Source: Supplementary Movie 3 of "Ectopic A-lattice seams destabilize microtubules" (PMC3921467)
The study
The authors work with purified proteins, not cells. Normal microtubules are mostly B-lattice with one A-lattice seam, a line where neighbouring protofilaments make a different lateral contact. Assembling tubulin with the fission yeast EB protein Mal3 gives microtubules with extra A-lattice. The authors ask how lattice type relates to microtubule behaviour.

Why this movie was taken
It compares dynamic microtubules grown from two kinds of seed. Seeds are Alexa-488-labelled pig brain tubulin with GMPCPP (green, epifluorescence), held on the glass by anti-Alexa-488 antibody. Upper panel (green outline): A-lattice-enriched seed, made with full-length Mal3, which was washed out before filming. Lower panel (red outline): B-lattice seed made without Mal3. Unlabelled S. pombe tubulin and GTP were then added; the dynamic microtubules are grey (dark-field) and are attached to the surface only through the seed. Yellow triangle: microtubule plus end. The printed clock is minutes:seconds, 00:00 to 27:04. Scale bar 3 µm. The caption does not identify other objects in view.

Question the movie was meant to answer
How do the two ends of the microtubules behave over time, and does this depend on the type of seed?

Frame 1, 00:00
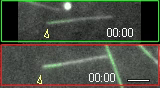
Each panel holds one microtubule, a tube of αβ-tubulin dimers stacked head to tail into protofilaments. The stacking gives it two different ends, and normally the plus end grows faster and switches more often between growth and shrinkage. GTP-tubulin adds at the tips and its GTP is later hydrolysed. While a GTP-rich cap remains, the end grows; when it is lost, the end shrinks rapidly (catastrophe). GMPCPP hydrolyses very slowly, so the Alexa-488 seeds should stay as stable templates while unlabelled fission yeast tubulin comes and goes at both ends. Because Mal3 was washed out, any difference between panels should reflect structure inherited from the seed, probably its lateral contacts, rather than bound EB protein.

Assembly is already under way at clock zero. Both minus ends carry long extensions of unlabelled tubulin, roughly 6 µm beyond the seed and similar in the two panels. The marked plus ends are nearly bare: the A-lattice-enriched seed has little or no visible polymer there, and the B-lattice seed at most a short stub. A bare plus end could have recently shrunk back to its seed or not yet started growing; one frame cannot separate these. The long minus-end extensions probably reflect sustained growth before filming, so the seed types cannot yet be told apart.

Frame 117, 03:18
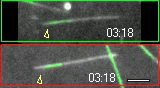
Tubulin is adding at all four ends, but the plus end of the A-lattice-enriched seed has already been through one catastrophe. Its stub grows to about 0.8 µm, disappears back to the seed within several seconds at about 00:45, as expected when the GTP cap fails, and then regrows at about 0.4 µm/min to roughly 0.9 µm by 03:18. The GMPCPP seed therefore stops shrinkage and templates again in under a minute. The B-lattice seed's plus end grows without a loss over the same time, gaining about 1.2 µm at a similar 0.4 µm/min. The nearly bare plus ends at clock zero were therefore competent to grow.

Both minus ends also extend without visible shrinkage, by about 1 µm on the A-lattice-enriched seed and slightly more on the B-lattice seed, where the tip passes a crossing microtubule without stalling. Minus-end growth is thus only a little slower than plus-end growth here, and both tips probably keep their GTP caps. The plus-end difference could reflect seed lattice, but one microtubule of each type over three minutes could differ this much by chance.

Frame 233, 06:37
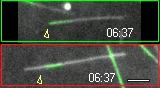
The plus end of the A-lattice-enriched seed is now cycling through growth and catastrophe, while the B-lattice plus end keeps growing. The A-lattice-enriched extension, about 1 µm long, is lost within seconds soon after 03:18. A new one is visible by 04:25, grows at about 0.4 µm/min to roughly 1 µm, and collapses as the clock reaches 06:37, leaving the seed bare again. Each time the tip probably loses its GTP cap after adding little tubulin, and shrinkage stops at the GMPCPP seed, which stays intact and templates another attempt within about a minute.

The B-lattice plus end pauses briefly around 03:51, then grows steadily, gaining about 1.4 µm overall to reach nearly 3 µm beyond the seed. Both minus ends lengthen without visible shrinkage, by about 0.8 µm on the A-lattice-enriched seed and 1.1 µm on the B-lattice seed. So the instability is confined to one end of one microtubule, arguing against a general tubulin shortage. Inherited lattice contacts could destabilise that tip, but seed-end damage or chance remain possible.

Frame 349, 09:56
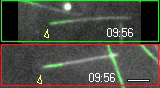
The B-lattice microtubule now switches abruptly to disassembly. Its plus end reaches about 3.4 µm, then at the end of the 08:17 clock step loses its whole extension back to the seed. The tip retreats progressively over about 15 seconds, judged from the even spacing of frames between clock steps, so it shrinks at roughly 15 µm/min. Such speed fits loss of the GTP cap exposing GDP-tubulin, with the GMPCPP seed halting the collapse. The minus end starts shrinking only about 10 seconds later, as the plus-end collapse nears the seed. It also retreats progressively, losing about 2 µm at around 8 µm/min, so it did not snap off at the crossing. It slows and stops about 0.5 µm past the crossing microtubule, then regrows about 0.4 µm, so it was rescued within its own dynamic lattice. The crossing may have helped. The close succession at the two ends may be coincidence or a shared disturbance.

The plus end of the A-lattice-enriched seed goes through two more short cycles, growing to about 0.9 µm and collapsing at 08:17, then to about 0.6 µm and collapsing just before this frame. Its minus end keeps growing, by about 0.9 µm. Instability is therefore no longer confined to that seed's plus end: the B-lattice plus end also undergoes catastrophe, but after building much more polymer.

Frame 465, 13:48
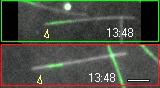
The B-lattice microtubule is rebuilding from both ends after its collapse, which shows that its seed still templates normally. Its plus end barely lengthens for the first minute, then grows steadily at about 0.4 µm/min, reaching roughly 2 µm beyond the seed, a gain of about 1.5 µm. Its minus end adds about 1.3 µm past the crossing microtubule. The rescued minus-end lattice therefore supports sustained growth, and both tips have probably re-formed GTP caps.

The plus end of the A-lattice-enriched seed starts again within about half a minute and grows at close to 0.4 µm/min to about 1.3 µm by 13:15, its longest so far. It then drops abruptly to about 0.75 µm, stops short of the seed and resumes growth. This is a partial collapse with rescue inside newly made lattice, so a failing cap at this tip need not clear the whole extension. Tubulin addition and restarting are no slower than at the B-lattice plus end. The shorter length therefore comes from frequent catastrophe, though the lattice's role remains unproven.

The minus end of the A-lattice-enriched seed gains about 0.7 µm without visible shrinkage. An unlabelled neighbour grows in from the side until it meets this long extension, which survives the contact.

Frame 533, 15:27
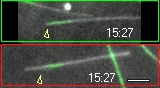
The plus end of the A-lattice-enriched seed undergoes another catastrophe. Its extension grows back to about 1.3 µm and is then lost entirely within a few seconds during 14:21. That loss, at well over 10 µm/min, is as fast as the earlier B-lattice collapse, as expected when a GTP cap fails. The seed is bare for about half a minute, then grows again to roughly 0.6 µm by 15:27. Reaching a normal growth rate therefore did not protect this tip, which supports early catastrophe as the main reason it stays short.

Over the same time the B-lattice plus end gains about 0.9 µm, returning to nearly 3 µm, somewhat short of the length from which it previously collapsed. Its minus end adds about 0.5 µm, so conditions there still favour growth.

The minus end of the A-lattice-enriched seed grows at least 0.8 µm, reaching the edge of view, so later growth there will be hidden. The unlabelled neighbour that had met it depolymerises, its tip retreating from the contact and out of view between 13:48 and 14:21, while this extension remains intact.

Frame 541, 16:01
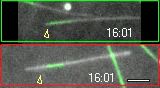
The plus end of the A-lattice-enriched seed is continuing its new growth attempt. Its extension stays at about 0.6 to 0.7 µm beyond the seed, with at most a 0.1 µm gain, which is what growth at about 0.4 µm/min would give in the roughly 15 seconds covered here. The GMPCPP seed therefore templated again well within a minute of the last catastrophe, as it did after the earlier ones.

The B-lattice plus end stays at nearly 3 µm with no measurable gain. So short an interval cannot separate a pause from slow growth, and brighter background blurs the tip. Its minus end is essentially unchanged, and neither end shrinks.

The neighbour that still slants toward the upper minus-end extension is a second microtubule, growing from its own labelled seed. It is not the one that met the extension from the other side and depolymerised by 14:21, so its presence does not argue against that loss.

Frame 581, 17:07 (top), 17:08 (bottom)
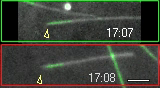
The B-lattice plus end undergoes a second catastrophe. Its roughly 3 µm extension shortens through about 1.7 and 0.5 µm and is back at the seed just after the clock reaches 16:34. The shorter intermediates show that tubulin is lost progressively from the tip rather than the extension snapping off at the seed. The loss takes about 10 seconds, so it runs at over 15 µm/min, similar to the first collapse. No convincing stall precedes it. By 17:08 a new stub of about 0.3 µm has formed, so the seed templates again within about half a minute.

The minus end stays intact and gains about 0.3 to 0.4 µm, so the two ends can switch independently. That makes coincidence more plausible for the earlier closely spaced losses, without ruling out a shared disturbance then.

The short plus-end stub on the A-lattice-enriched seed, about 0.7 µm long, is lost at nearly the same moment, and it has already regrown to about 0.6 µm. Both plus ends therefore undergo catastrophe and restart promptly, but the B-lattice end has twice reached about 3 µm or more first. The upper minus-end extension persists.

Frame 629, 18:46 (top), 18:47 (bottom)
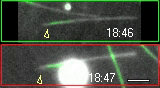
The long minus-end extension on the A-lattice-enriched seed has begun to shorten, its first visible loss. Its lattice ran to the edge of view until the clock reached 18:46, but its tip now lies about 0.4 µm inside, only a few seconds later. The true loss could be larger because any growth beyond the edge was hidden. So fast a retreat fits the start of a catastrophe rather than slow subunit loss.

The same seed's plus end is growing well, to about 1.1 µm, having restarted within half a minute of its last loss. The two ends again behave independently.

The B-lattice microtubule is rebuilding at both ends: its plus end gains about 0.5 to 0.6 µm (roughly 0.4 µm/min) and its minus end about 0.4 µm. Both plus ends therefore grow at similar rates, again pointing to catastrophe timing rather than tubulin addition as the difference. A strongly scattering particle, probably drifting through, hides part of the B-lattice microtubule but leaves both tips visible and growing.

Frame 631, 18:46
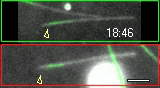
The long minus-end extension on the A-lattice-enriched seed is still shrinking, by a further 0.3 to 0.4 µm. With the retreat seen just before, at least 0.7 µm has gone in about seven seconds, or roughly 6 µm/min. The seed does not shift consistently with the tip, so sway is not the explanation. This rate is many times faster than growth and close to that of the B-lattice minus end's earlier loss, so the GTP cap has probably failed at this end. Most of the extension survives so far.

That seed's plus-end stub stays about 1.1 µm beyond the seed, with no clear net growth, as expected over a few seconds. The B-lattice microtubule also keeps both tips essentially in place. As the scattering particle moves toward the crossing microtubule, it uncovers a continuous lattice from the B-lattice seed outward. The particle therefore appears to be drifting past, and the hidden stretch was neither broken nor depolymerised.

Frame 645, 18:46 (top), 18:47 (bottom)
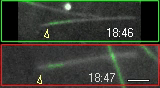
The retreat of the long minus-end extension on the A-lattice-enriched seed has stopped. Its tip holds its place for about 25 seconds after losing at least 0.7 µm in a few seconds. The end has therefore been rescued within its own dynamic lattice after a brief catastrophe, probably by regaining a GTP cap. The same seed's plus end reaches about 1.4 µm, a gain of roughly 0.2 µm, so it now matches or slightly exceeds its longest extension so far without collapsing.

The B-lattice microtubule survives intact: with the scattering particle gone, its lattice runs unbroken from the seed past the crossing microtubule. Both tips creep outward by 0.1 to 0.2 µm, and the late fading is defocus, since the seed and crossing microtubule blur too, not depolymerisation. All four ends therefore persist. The printed clock moves only in half-minute steps, but the spacing of the frames gives plus-end growth of about 0.4 to 0.6 µm/min at both seeds.

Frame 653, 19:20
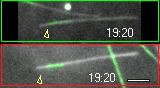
Both plus ends are growing slowly, and no end shows catastrophe. The plus end of the A-lattice-enriched seed has reached about 1.5 µm, its longest extension so far. It is slightly longer than the B-lattice plus end, at about 1.2 to 1.4 µm. This seed can therefore template lattice that outlasts its earlier stubs, so its short plus end is not a fixed length limit. Catastrophe timing explains the difference better, since each attempt probably loses its GTP cap at a variable moment.

The same microtubule's minus end holds the position where it was rescued, advancing by 0.1 to 0.2 µm at most, with no renewed shrinkage. The B-lattice minus end gains a similar small amount, and its lattice returns to sharp focus unbroken, confirming that the fading was defocus.

Only about 15 seconds pass here, so small gains are close to what can be resolved.

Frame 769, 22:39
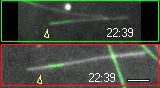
Both ends of the A-lattice-enriched microtubule undergo catastrophe. Its plus end loses its longest extension, about 1.6 µm, within several seconds at 19:53, faster than 10 µm/min. It then makes two more short attempts rather than staying bare: about 0.4 µm, lost at 20:26, and about 0.7 µm, lost as the clock reaches 22:39. Growing longer therefore did not secure its GTP cap, and prompt restarts are repeatedly cut short by early catastrophe.

The minus end meanwhile recovers to the edge of view by about 21:00, then at the end of the 22:06 step loses at least 1.6 µm in about 15 seconds (roughly 7 µm/min). Growth hidden beyond the edge could make the true loss larger. The tip has since held still for about 20 seconds, so this end has probably been rescued again. The last plus-end loss falls within seconds of this minus-end loss. The B-lattice microtubule did something similar in the opposite order near 08:17, so some coupling or shared disturbance is possible, but coincidence is not excluded.

The B-lattice microtubule grows at both ends without a loss. Its plus end gains about 1.4 µm (0.4 µm/min), reaching about 2.7 µm, and its minus end gains about 1 µm. Shared conditions thus still support growth, though inherited lattice and chance remain unresolved with one microtubule each.

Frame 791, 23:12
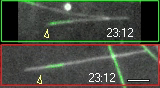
The minus end of the A-lattice-enriched microtubule remains where its shrinkage stopped, so rescue is now clear. At its previous loss rate several micrometres more should have gone, but the tip holds. It stopped nearly 3 µm beyond its contact with the neighbour, so that contact did not directly block shrinkage. The end probably regained a GTP cap within its own dynamic lattice, as the B-lattice minus end did earlier. The same seed's plus end has begun another attempt, a faint stub of about 0.4 µm, within about a minute of its last collapse.

The B-lattice plus end gains about 0.2 µm and again reaches nearly 3 µm, close to the lengths from which it collapsed twice, but shows no catastrophe yet. Its minus end grows slightly and meets a second labelled microtubule. The outer lattice looks narrower and shifted toward that contact, so it may now be steadied there, though better focus could also sharpen it.

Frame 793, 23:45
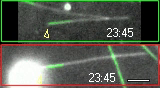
The B-lattice plus end can't be scored now, because a strongly scattering particle covers most of its roughly 3 µm extension. About 0.6 µm of lattice remains visible between the seed and the glare. Some plus-end polymer therefore persists, but a shorter remnant after partial loss, or a regrown stub, would look the same as an intact extension.

The B-lattice minus end has swung away from the second labelled microtubule, and its tip now lies slightly short of that neighbour. The contact was therefore brief rather than a lasting anchor, and the outer lattice, held only through the distant seed, still moves freely. Any subunit loss is small and hard to separate from this sway.

The A-lattice-enriched microtubule is essentially unchanged: its minus end holds its length, and its plus end keeps the faint stub of about 0.4 µm. Although the clock steps by half a minute, only a few seconds separate these frames, so little change is expected.

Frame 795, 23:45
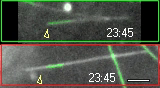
The B-lattice plus end kept its extension while it was hidden. With the scattering particle gone, continuous lattice runs about 3 µm beyond the seed, essentially the length seen at 23:12. This settles the doubt in my last note: at about 0.4 µm/min, a 0.6 µm remnant would need roughly six minutes to regrow this far, but only a few seconds have passed. The tip has therefore probably kept its GTP cap. No net gain is expected over so short a time, so this says nothing about a stall.

The B-lattice minus end has swung back to touch the second labelled microtubule, so the apparent shortfall was mainly sway rather than subunit loss.

The A-lattice-enriched microtubule shows no resolvable change: its minus-end tip holds and its plus end keeps a faint stub of about 0.4 µm. Its fainter lattice is probably defocus, since the neighbour dims too.

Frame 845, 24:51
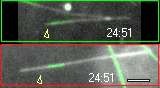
The B-lattice plus end keeps growing, just past both lengths at which it collapsed. It gains about 0.7 µm and reaches roughly 3.6 µm beyond its seed, its longest extension so far. There was therefore no lasting stall, and 3 µm is not a fixed limit: catastrophe probably depends on when the GTP cap happens to fail. The gain corresponds to about 0.5 µm/min, close to its earlier rate.

The B-lattice minus end reaches the second labelled microtubule and probably begins to overlap it. Its outer lattice alternately blurs and sharpens, so it still seems to sway, and late glare obscures the exact tip.

On the A-lattice-enriched seed, the faint plus-end stub is lost soon after 23:45, during a brief blur of the whole field. A new extension follows within about half a minute and grows to roughly 0.7 µm by 24:51. This is one more early catastrophe with a prompt restart. Its minus-end tip stays within about 0.3 µm of its rescued position, with no clear regrowth yet.

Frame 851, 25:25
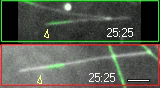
The B-lattice microtubule keeps its long plus end, which stands at about 3.6 to 3.7 µm beyond the seed. Any gain is 0.1 µm or less, as expected at its usual rate because only about ten seconds pass here. The end has now outlasted both earlier collapse lengths, presumably with its GTP cap still intact.

Its minus end swings briefly, bending the outer lattice, then straightens and meets the second labelled microtubule at a bright spot where their signals overlap. No growth beyond that neighbour is resolved. The contact may hold the tip or hinder its extension, but the first crossing also brightens, so sharper focus explains part of the change.

The A-lattice-enriched seed keeps its new plus-end extension of about 0.7 µm without measurable growth over so short a time. Its minus-end tip holds its place, with no renewed shrinkage.

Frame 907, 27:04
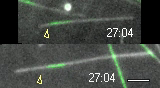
Three ends elongate through this interval, and no end of either seeded microtubule undergoes catastrophe. The A-lattice-enriched plus end grows progressively from about 0.7 to 1.6 µm, matching its longest earlier extension. At about 0.5 µm/min it is no slower than the B-lattice plus end, which adds 0.6 to 0.7 µm (0.4 µm/min) to reach roughly 4.3 µm. It also restarted promptly after each loss. So the A-lattice-enriched end probably stays short because catastrophe comes early and often, not because tubulin adds or nucleates slowly. One microtubule of each type cannot show that seed lattice causes this.

The A-lattice-enriched minus end gains about 0.5 µm, so its rescued lattice supports renewed growth. Its neighbour loses at least 3 µm between 26:31 and 27:04, taking the bright overlap with it, so that brightness came from two lattices lying together. The extension survives, so it did not depend on the neighbour.

The B-lattice outer minus-end lattice bends near the first crossing, then straightens; its tip remains at the second labelled microtubule without resolved growth beyond it.

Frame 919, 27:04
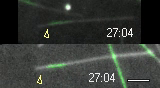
The B-lattice plus end undergoes a third catastrophe in the closing seconds. After holding at about 4.4 µm, the extension shortens progressively through 3.6 and 2.6 to about 1.5 µm beyond the seed, while the remaining lattice stays continuous. The loss takes about 11 seconds, so it runs at roughly 16 µm/min, much like the two earlier collapses. This again shows tubulin being lost from the tip rather than the polymer snapping off, probably by protofilaments peeling once the GTP cap has failed. Collapse from a longer extension than either earlier one again argues against a fixed length limit. Whether shrinkage reaches the seed cannot be seen.

The B-lattice minus end keeps its position at the second labelled microtubule, so a plus-end collapse does not by itself bring down the other end within these few seconds. The A-lattice-enriched microtubule keeps both extensions, with a plus end of 1.6 to 1.8 µm, its longest in the movie; its final dimming is a fade of the whole panel, not depolymerisation.

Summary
Each stable GMPCPP seed templates unlabelled tubulin at both ends. A tip grows while its GTP cap presumably persists and shrinks rapidly once the cap fails; the movie shows lengths, not caps. At 00:00 both minus ends already carried about 6 µm of polymer, while the plus ends were nearly bare.

The A-lattice-enriched seed's plus end cycled throughout. It made short extensions, usually 0.4 to 1.3 µm and once 1.6 µm, and lost them back to the seed eleven times, with one further partial loss rescued at 13:15. Only its last extension, still present at the end, reached about 1.8 µm. The B-lattice plus end grew to about 3.4 µm and collapsed at 08:17 to 08:50, to about 3 µm and collapsed by 16:34, then to about 4.4 µm before shrinking in the closing seconds. Plus ends grew at roughly 0.4 to 0.5 µm/min and shrank at around 15 µm/min.

Minus ends mostly grew, at about 0.25 to 0.35 µm/min. The B-lattice minus end had one partial loss (08:50) and the A-lattice-enriched one had two (18:46, and just before 22:39). All stopped within dynamic lattice.

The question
The movie answers this partly. Both microtubules show growth and catastrophe at both ends, and plus ends switch more often. The plus end on the A-lattice-enriched seed stays shorter because catastrophe comes early and often. It adds tubulin as fast as the B-lattice plus end and restarts as promptly, usually within a minute. The minus ends show no clear seed-dependent difference.

The frame at 15:27 shows the contrast well: about 0.6 µm of plus-end polymer against nearly 3 µm. At 18:46 and in the final frame the two plus ends are similarly short, so single frames can mislead. Sparse sampling also tends to catch the A-lattice-enriched seed between attempts. With one microtubule per seed type, seed lattice cannot be shown to be the cause.

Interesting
First, eleven complete plus-end collapses on the A-lattice-enriched seed against two, plus one under way, on the B-lattice seed occur without a difference in growth rate or restart time. Something at that end may raise catastrophe alone. Elsewhere, drug-induced changes in protofilament number between lattice segments promote catastrophe micrometres away (PMC8713758), so a structural mismatch inherited from the seed is plausible here, but seed-end damage is too. Confidence in the count is high, in the cause low. Score catastrophe times on many seeds of both types.

Second, plus-end losses nearly always reached the seed, as reported for pure fission yeast tubulin (PMC4749977), whereas all three minus-end losses stopped in dynamic lattice. Minus ends may be rescued more readily, or the crossing microtubule may have helped at the B-lattice one. Confidence is low, with three minus-end events. Score rescues on isolated microtubules with independently confirmed polarity.

Third, two of the three minus-end losses came within seconds of a collapse at the same microtubule's plus end: just after it on the B-lattice microtubule at 08:50, and just before it on the A-lattice-enriched one near 22:39. Many other plus-end collapses had no partner. This could be chance, a shared disturbance or coupling along the lattice. Confidence in the timing is high, in any coupling low. Test with end-to-end correlation across many microtubules.

